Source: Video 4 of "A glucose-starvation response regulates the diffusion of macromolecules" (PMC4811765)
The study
The authors withdraw glucose from yeast cells and test whether this changes the movement of large particles inside the cells and the mechanical properties of the cells. Most of the work is in budding yeast; fission yeast is used for comparison.

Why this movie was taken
It follows fission yeast (Schizosaccharomyces pombe, wild type, naturally rod-shaped) during enzymatic removal of the cell wall (spheroplasting). The caption does not state the medium, but the starved cells are in a separate movie, so these should be the non-starved control. By the methods, such cells are kept in Edinburgh minimal medium with 2% dextrose, then put in the same medium with 1.2 M sorbitol, Trichoderma lysing enzymes and zymolyase at 30°C for 1 h. Single panel, greyscale, apparently transmitted light, with no fluorescent marker. A green square marks one region; the paper does not explain it. 121 frames; frame interval and scale are not stated, and no clock or scale bar is visible in the first and last frames.

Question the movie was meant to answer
What happens to the shape of glucose-fed fission yeast cells while their wall is being digested?

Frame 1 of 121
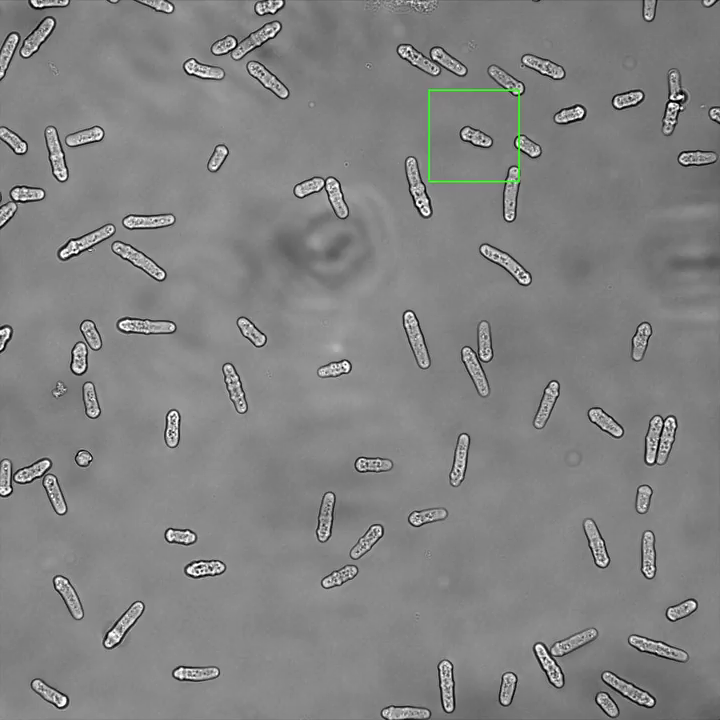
Fission yeast is a rod because its wall holds it in that shape. A shell of glucans and galactomannan resists turgor, and growth at the tips lengthens the cell at nearly constant width until it divides in the middle. Here lysing enzymes and zymolyase should cut the wall glucans, while 1.2 M sorbitol should keep the naked cell from bursting. That is well above the roughly 0.4 M at which fission yeast protoplasts match the volume of walled cells [PMC10274794], so turgor should at first be cancelled. The treatment tests what lies beneath the wall: a fluid cytoplasm inside a tense membrane should relax toward a sphere, whereas a solid-like interior could keep the rod after its mould is gone. These cells are probably glucose-fed, so they set the baseline for the starved cells.

At this point the wall, or enough of it, still dictates form. Nearly all cells are rods with rounded ends, and their range of lengths fits an unsynchronised, growing population. Many flanks are wavy, and the cytoplasm is coarsely granular, probably because sorbitol has drawn out water and the slackened wall has buckled around a shrunken, crowded cell; early local wall digestion could add to this. One small cell is already round, but a single frame cannot show whether it lost its wall or is dead. No general rounding has begun.

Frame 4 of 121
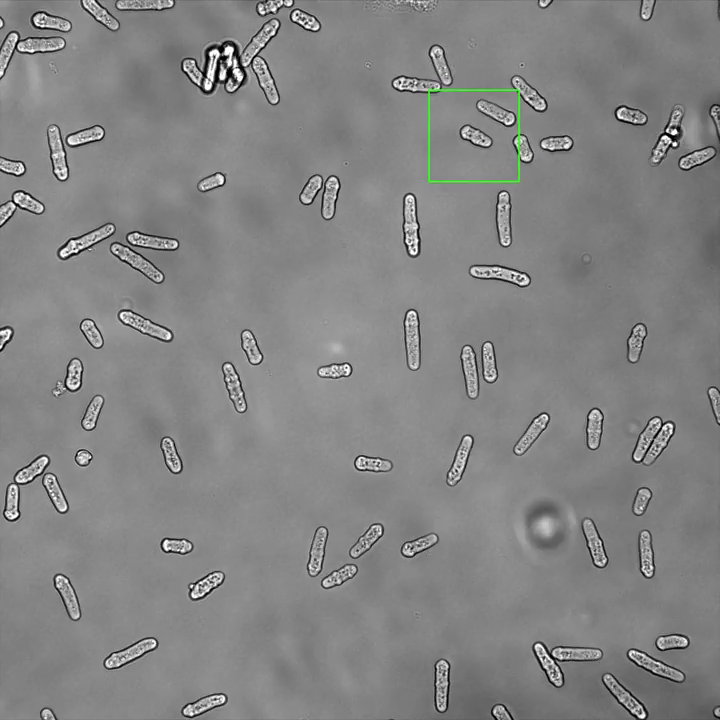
Almost all cells still behave as stiff rods: the wall has evidently not been weakened enough to let them relax. Cells that turn or shift position keep their length, width and curvature, including the long bent cell below the boxed area. The movement is not cellular, since fission yeast cannot swim; many loose cells drift in a similar direction, as expected from settling and fluid flow, while others, including the central cell in the box, stay attached. The newly arrived dark clump was carried in too, so it says nothing about cells changing.

One knobbly cell at the upper edge now has a round body at its tip. It may be the first membrane bleb pushed through a weak spot, but the cell is partly out of view and a drifting particle could have stuck there. Another cell shows a small bump near an end, which is open to the same doubt. A few flanks look smoother, but rolling about the long axis could do that, so recovery of volume in sorbitol is only a guess. The small round cell is unchanged. The lag in most cells is probably the time the enzymes need to cut enough glucan links for the shell to yield.

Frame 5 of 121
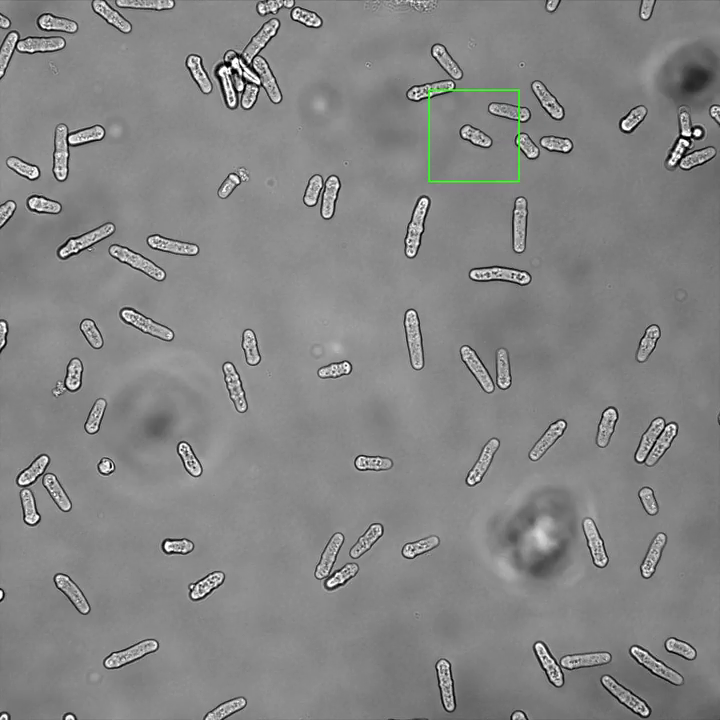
The first clear breach of a wall appears, in one cell only. The short rod left of centre was filled and sharply outlined one frame ago; it now has a round clump of granules at one tip and a paler, lower-contrast body. Probably the wall opened at that end, the membrane tore, and cytoplasm spilled out, lowering the refractive index inside while the rest of the wall kept its rod outline. Failure is thus abrupt and local, not a general softening.

The other walls still hold: rods have drifted or swung round without shortening, widening or rounding. The vertical rod below the box moves with its step intact, a slightly narrower end beyond a collar. Such collars in fission yeast are often birth scars, rings of wall left by earlier divisions, so some of the uneven outlines I attributed to sorbitol shrinkage may be built into the wall.

The round body on the upper-edge cell stays at its tip. The small bump near another cell's end has not grown, so it gives no sign of membrane escaping there. The round cell has drifted without changing size. At the far right a bright sphere stands clear of a stacked pair, but it was already at their junction in the first frame and need not have come from either.

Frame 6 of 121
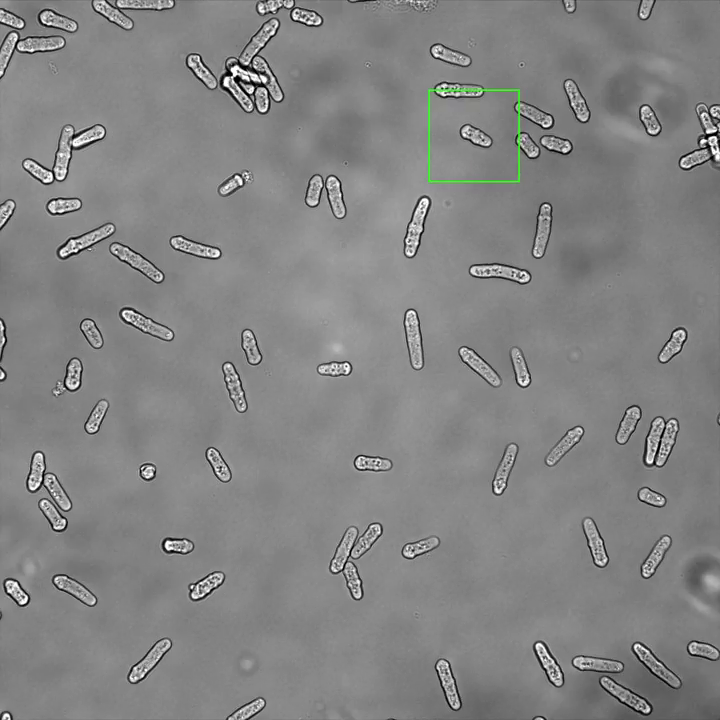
Most walls still carry the load: no further rod has visibly burst, shortened or begun to round. Loose cells have drifted and swung, most of them the same way, while their outlines travelled with them. The collared rod below the box keeps its step, and its slight new curve is probably an existing bend turned into view as it rolled. The attached cell in the box keeps its shape and waviness, so sorbitol shrinkage or built-in wall relief has not visibly changed there. The cell with the small bump near its end also shows no further bulging.

The ruptured short rod keeps its granular clump at the same tip as it tilts, and its body stays pale. The spilled material therefore remains joined to the opening, and the loss of contents looks lasting. The knobbly rod at the far right is still filled and sharply outlined. The bright sphere is now against the rearranged group at the far right and has not visibly enlarged, giving no support for membrane swelling out of a cell. The enzymes are probably cutting glucans everywhere, but in nearly every cell enough of the shell remains to prevent relaxation.

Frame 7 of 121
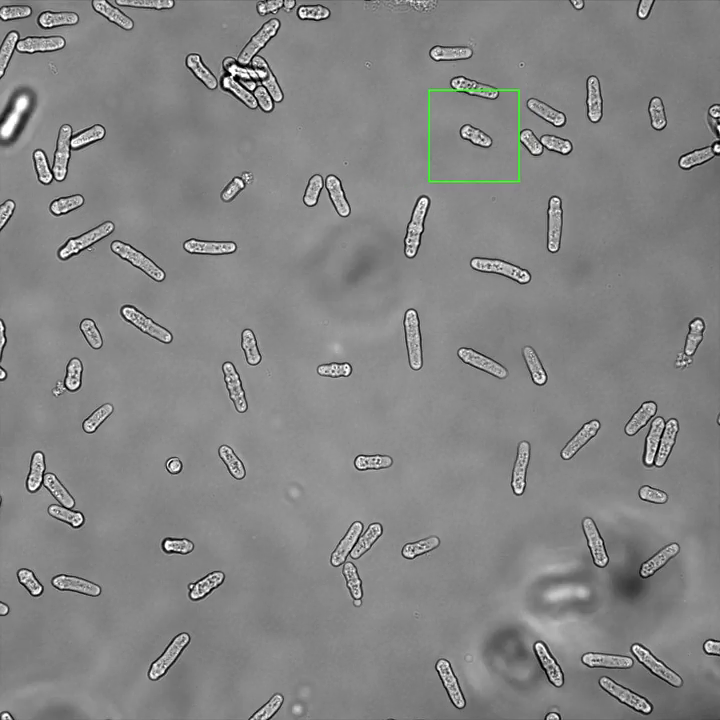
A second wall gives way, again at a cell end, where growth and division remodel the wall and enzymes might break through first. The knobbly rod at the far right was filled and sharply outlined one frame ago; its outline is now weaker and a granular clump sits at its narrower end. This matches the earlier burst of the short rod left of centre, so cytoplasm has probably spilled through a hole at that tip, although the cell has not yet emptied or collapsed.

In the three-cell group at lower centre, the lowest rod shows something different. It has a small, smooth round body at its free tip that was absent before. This could be membrane-bound cytoplasm squeezing through a breach without bursting, or a drifting particle; growth of the body would favour escape.

Most walls still bear the load: attached rods, including the boxed cell, keep their shape, while loose ones drift and swing without shortening. Blurred rods above the focal plane are probably still settling, so the population in view is not yet fixed.

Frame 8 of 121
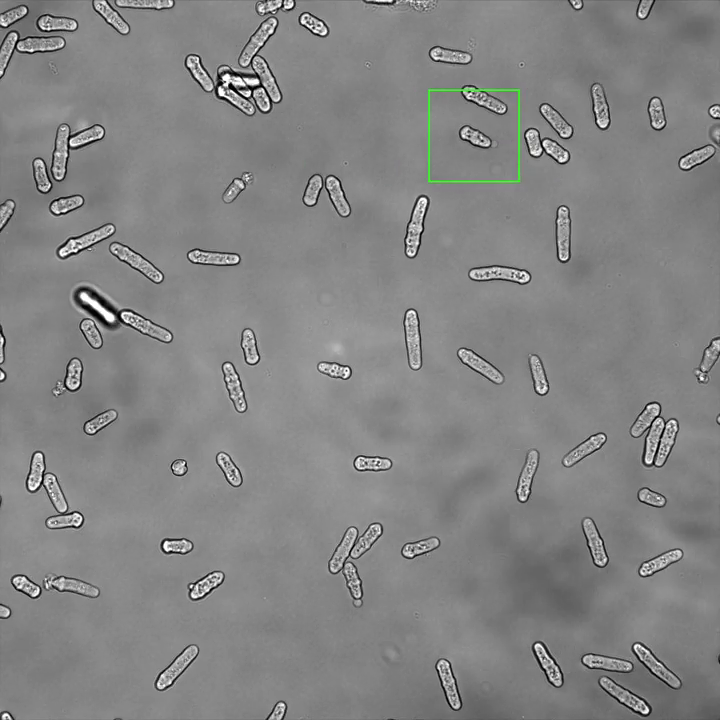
Bursting continues one cell at a time while neighbours are still rods. At lower left, a long rod that was intact in the previous frame has a granular clump at one tip and a paler, low-contrast body. Probably the membrane ruptured through a hole at that end and cytoplasm spilled out, lowering the refractive index inside. The remaining wall keeps a rod-shaped husk, as it did in the short rod left of centre and the knobbly rod at far right, so failure here is local rather than a general softening. That three cells have failed abruptly at one end also suggests that the openings form suddenly once a small patch of wall has thinned enough.

The gentler route also gains support. The round body on the three-cell group stays smooth and attached to the same tip, though it has hardly grown, and a faint small sphere has appeared at the boxed cell's tip. Both could be early blebs of membrane-bound cytoplasm. The small round cell still turns over, showing its notched side again, and has not changed otherwise. No intact rod is rounding yet.

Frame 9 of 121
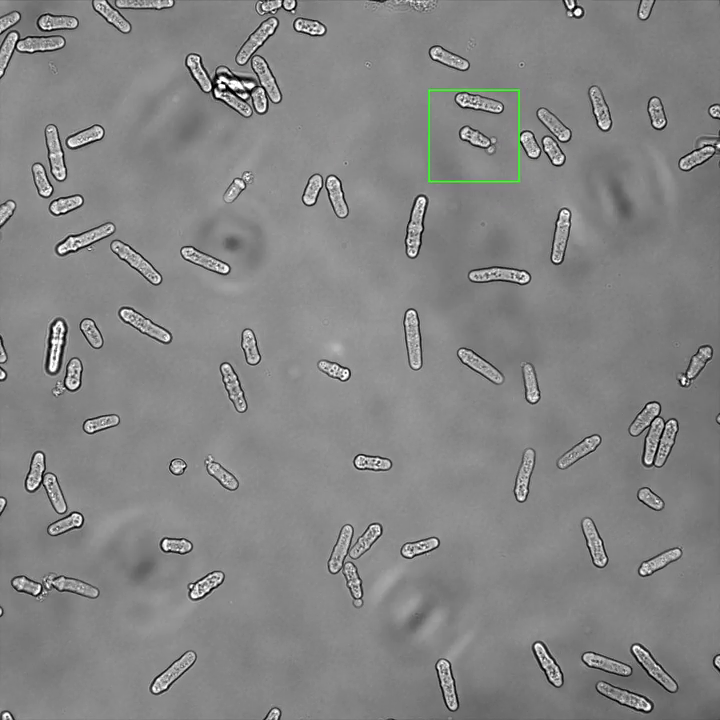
Wall failure is spreading, still as local breaches at cell ends. A medium-length rod at lower left, intact one frame ago, now has a ragged granular tuft at one tip and a paler body; as in the earlier bursts, cytoplasm has probably spilled through a hole while the remaining wall keeps the rod outline. The small cell beside the first lower-left husk also looks paler and has granular material at its facing end, so it may have lysed too, unless it merely touches its neighbour's debris.

The gentler route is now clear in one cell. At the upper edge, the knobbly cell with a sphere at its tip has drawn its contents away from the opposite end, leaving a pale cup of empty wall. Cytoplasm is therefore moving out of the wall into the sphere as a membrane-bound body. The boxed cell may be starting the same way: its faint speck has become distinct small round bodies at the same tip, although the cell has not visibly shrunk.

The small round cell is unchanged. Most rods remain unrounded.

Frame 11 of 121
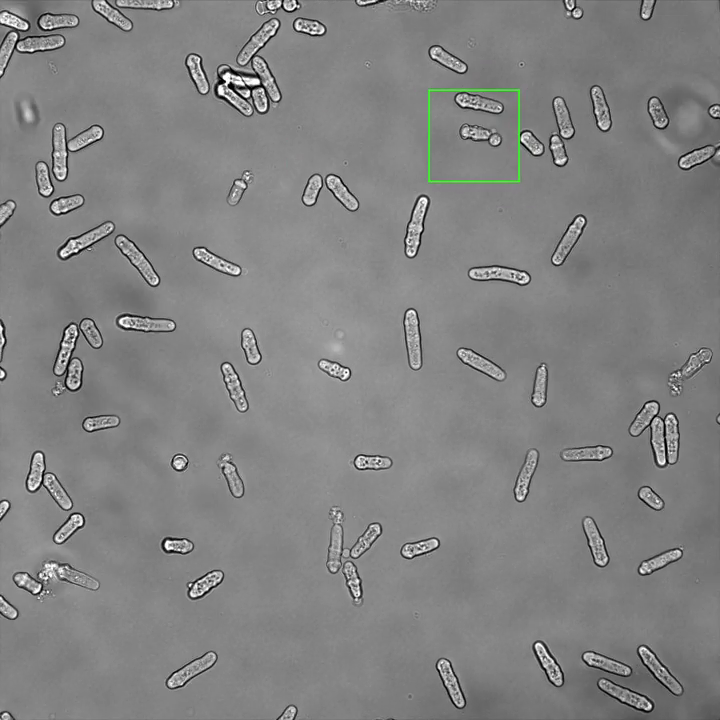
Cells are now losing their contents by two routes, fast rupture and slower extrusion. The boxed cell shows the slower one: the small round bodies at its tip have given way to one larger smooth sphere, while the rod behind looks more uneven. This supports membrane-bound cytoplasm squeezing through a narrow wall opening, probably driven by remaining internal pressure and membrane tension. The sphere suggests that the escaped portion can flow and round up, while the wall still holds the rest. A second cell of the three-cell group has also gained a smooth round body at its inner tip.

The upper-left rod of that group ruptures instead. It was intact one frame ago and now has granular material at its tip and a pale, rod-shaped body, as expected when membrane fails and cytoplasm spills out. The far-right knobbly rod has paled further and its clump has spread. The medium rod at lower left has also paled further, so a burst cell can go on emptying for some frames after its membrane fails. The small round cell has a smoother outline, perhaps from turning. Most rods remain intact.

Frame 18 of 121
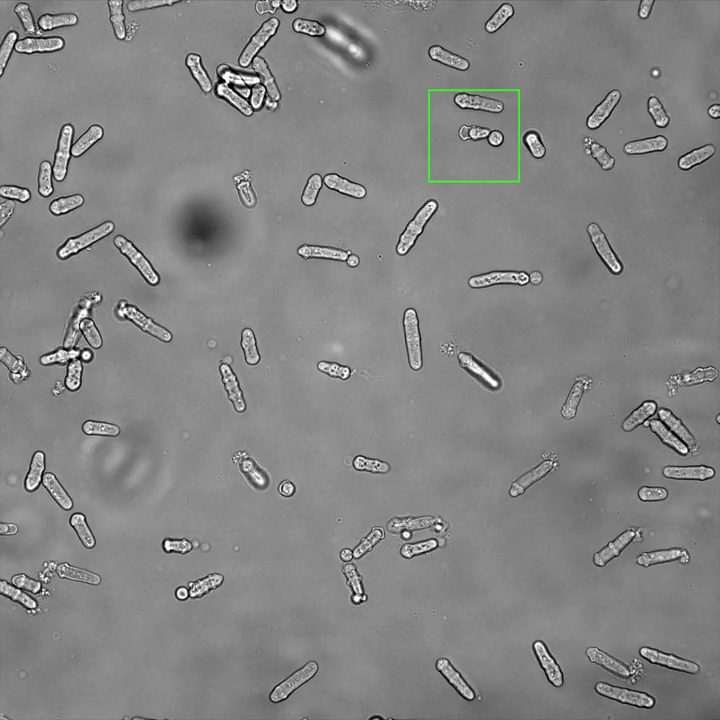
The boxed cell now shows that the cytoplasm leaves the wall rather than rounding inside it. Its terminal sphere has enlarged, and at the opposite end the protoplast has pulled back, exposing a pale, empty wall cup. The wall therefore stays fairly rigid while the living contents move toward the opening, probably driven by residual pressure and membrane tension. That requires a glucose-fed cytoplasm fluid enough to squeeze through a narrow gap.

Other cells are taking this route too. The rod left of centre grows a bleb at one tip over several frames, the long bent cell below the box gains a sphere at one end, and others at lower left and in the lower-central group carry similar spheres.

Rupture is also spreading, especially on the right, where several formerly intact rods have paled and carry granular tufts at one end. Openings at cell ends are common to both routes; whether the membrane survives passage probably decides the outcome. Many rods remain intact.

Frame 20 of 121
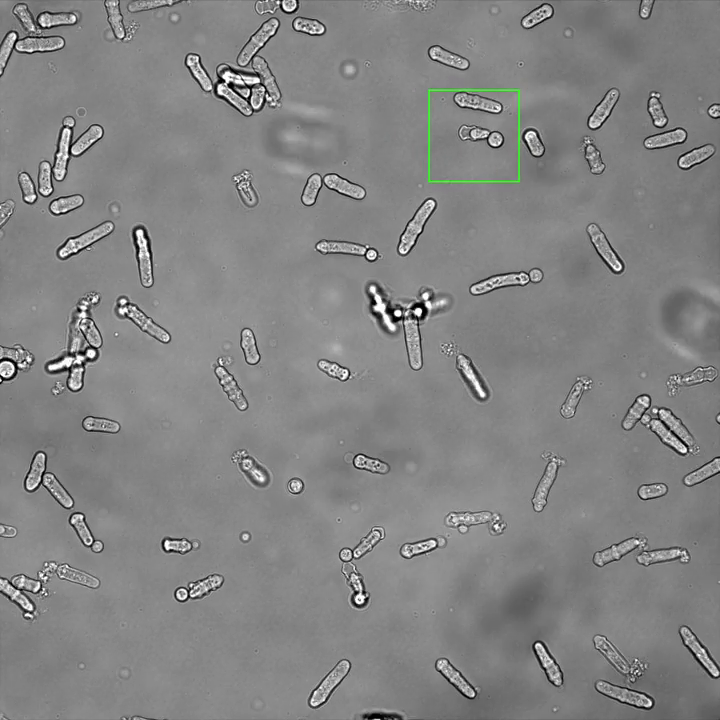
More walls are opening at the tips, and one cell now suggests that the two routes are connected. The wavy rod left of centre had a smooth bleb at its upper tip; one frame later a ragged granular tuft takes its place, and the rod behind looks paler. Probably the bleb's membrane burst and the cell lost its contents through the same hole, which supports the idea that membrane survival decides between extrusion and lysis.

Elsewhere extrusion continues. The long rod at upper left and a short rod at lower left each gain a smooth terminal sphere within two frames. The lowest cell of the lower-central group now repeats the boxed cell's pattern: its cytoplasm has withdrawn from one end, leaving a clear wall cup, while a sphere sits at the other. The wall thus keeps its form as it is vacated.

The boxed cell's own sphere has barely changed, so its exit is slow or stalled, perhaps because driving pressure fell as volume escaped.

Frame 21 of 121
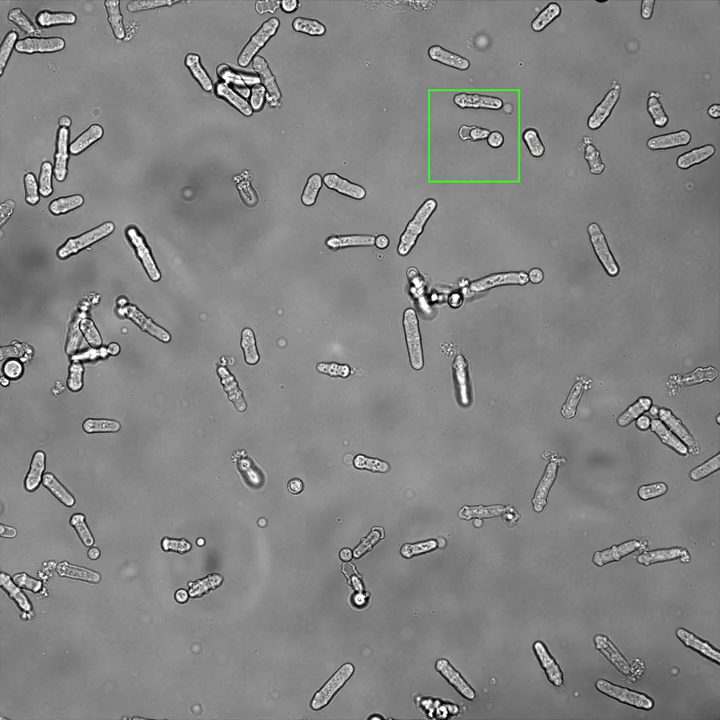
Extrusion goes on in several cells. At lower left, a short rod's terminal sphere now lies clear of its tip. Either the neck of membrane pinched off, sealing a small piece of cytoplasm, or a thread too thin to see still joins them. If it did seal, one cell could yield a sphere without its whole protoplast leaving.

In the lower-central group, the lowest cell's contents have withdrawn a little further from the clear wall cup, so exit continues there, while the lower boxed cell shows no visible advance. Near the upper boxed rod's tip lies a faint, granular sphere that was not there one frame ago. The rod keeps its outline and contents and shows no neck, so this is more likely a vesicle or fragment released elsewhere and drifting past than a new bleb.

Rupture also spreads: a rod right of the box gains a granular tip. Many walls still hold.

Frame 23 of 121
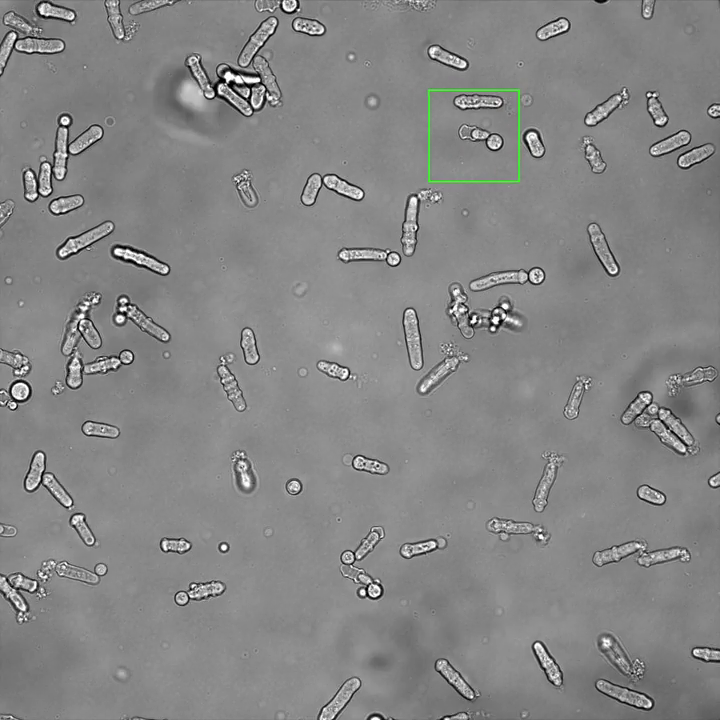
More terminal blebs are now separating from their cells. The short rod's sphere at lower left has moved farther from the tip, making a hidden tether unlikely, and a neighbouring rod's sphere has also drifted off, down to the husk beside it. Both spheres keep smooth outlines, so the membrane neck probably pinched and resealed, leaving most of the cytoplasm inside the wall. Not every bleb survives: in the far-right group a smooth sphere turns into a granular clump within one frame, as expected if its membrane burst. The faint sphere beside the upper boxed rod has floated away from an unchanged rod, so it was probably a passing vesicle.

Failure can also be abrupt. The long rod below the box went from intact to paler, narrower and bumpy within one frame, with a granular tuft at its tip, as expected if membrane rupture released the pressure stretching its wall.

The lowest cell of the lower-central group continues emptying: its wall cup is longer and two spheres now sit at the exit. The lower boxed cell advances only slightly, its sphere a little larger.

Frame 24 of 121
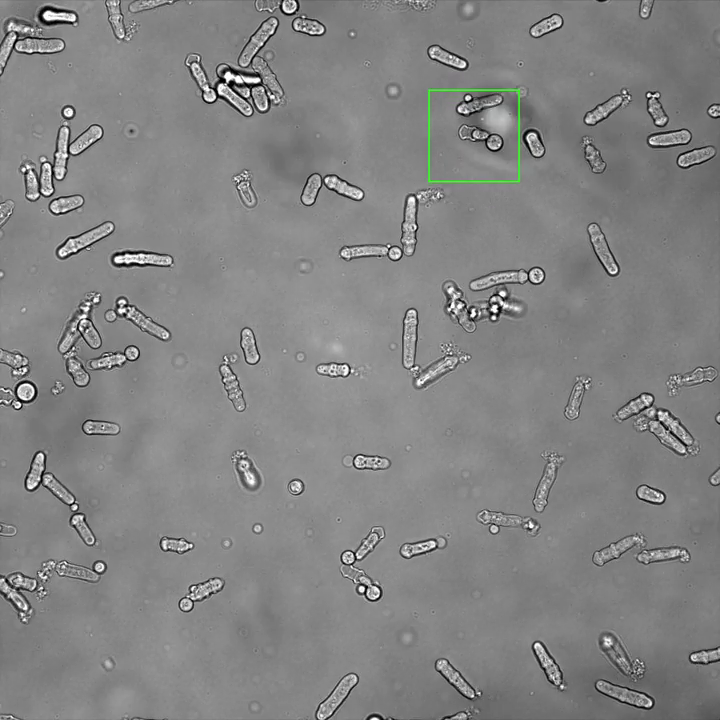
Extrusion can be fast. In the upper-left clump, the leftmost rod already had a short empty cup and a small sphere one frame ago; now the cup is longer and the sphere clearly larger, while about half of the rod is still filled. Its contents slide toward the opening as a body, and the wall keeps its shape. The lower boxed cell hardly changes over the same step, so exit speed varies widely, probably with gap size and remaining pressure.

Pinching-off recurs in the collared rod at upper left: its terminal sphere now stands clear, leaving only a small bleb at the tip. One sphere of the two-sphere cell left of centre has also drifted away, so membrane often reseals after escaping.

Rupture continues alongside. A short rod at upper left and the long upright rod near the centre each gain a granular tuft, and the small rod below the lower-left husk and the upper rod of the far-right group both pale. The upper boxed rod now carries a small sphere near one end, but contact with a drifting vesicle remains possible.

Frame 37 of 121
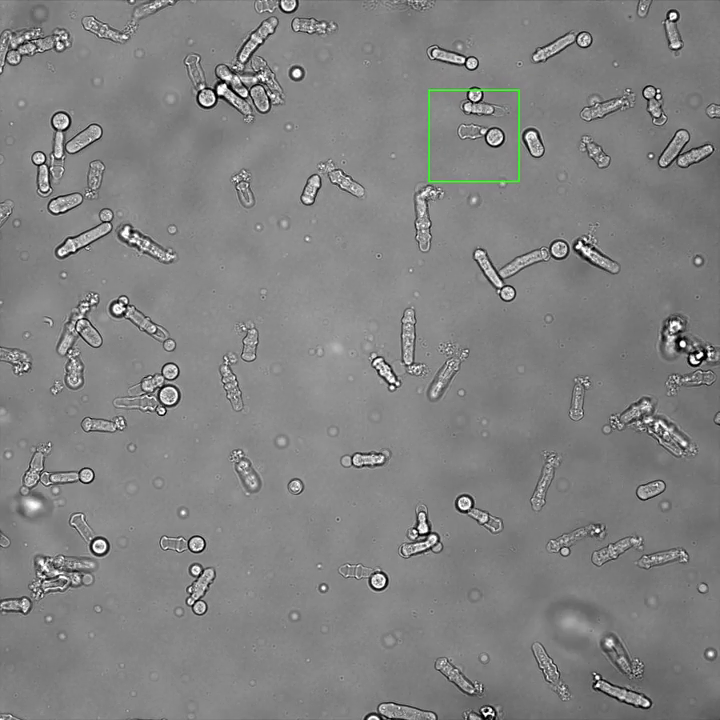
Many protoplasts now finish leaving their walls and become spheres, so form was held by the wall rather than by the glucose-fed cytoplasm. The lower boxed cell leaves slowly: the portion left inside steadily drains into its sphere, whose volume grows by about 40 per cent beside a clear husk. The upper boxed rod is extruding too. Its small sphere grows steadily while contents later recede from the opposite end, ruling out a drifting vesicle. At lower left, two short rods have also become empty shells beside smooth, granule-containing spheres, one of them within about two frames.

In the lower-central group, the lowest cell also finishes. Its last plug of cytoplasm passes into the larger sphere, leaving an empty ridged wall, while the smaller sphere that sat beside it drifts away. That small sphere was therefore already sealed off, and one cell has yielded two bodies. The long bent cell still empties slowly, its sphere only modestly larger.

Lysis remains abrupt: the long rod below and right of the box was filled two frames ago and is now narrow, bumpy and tufted. Few untouched rods remain, so wall failure is now widespread, though husks keep their rod outlines and digestion is incomplete.

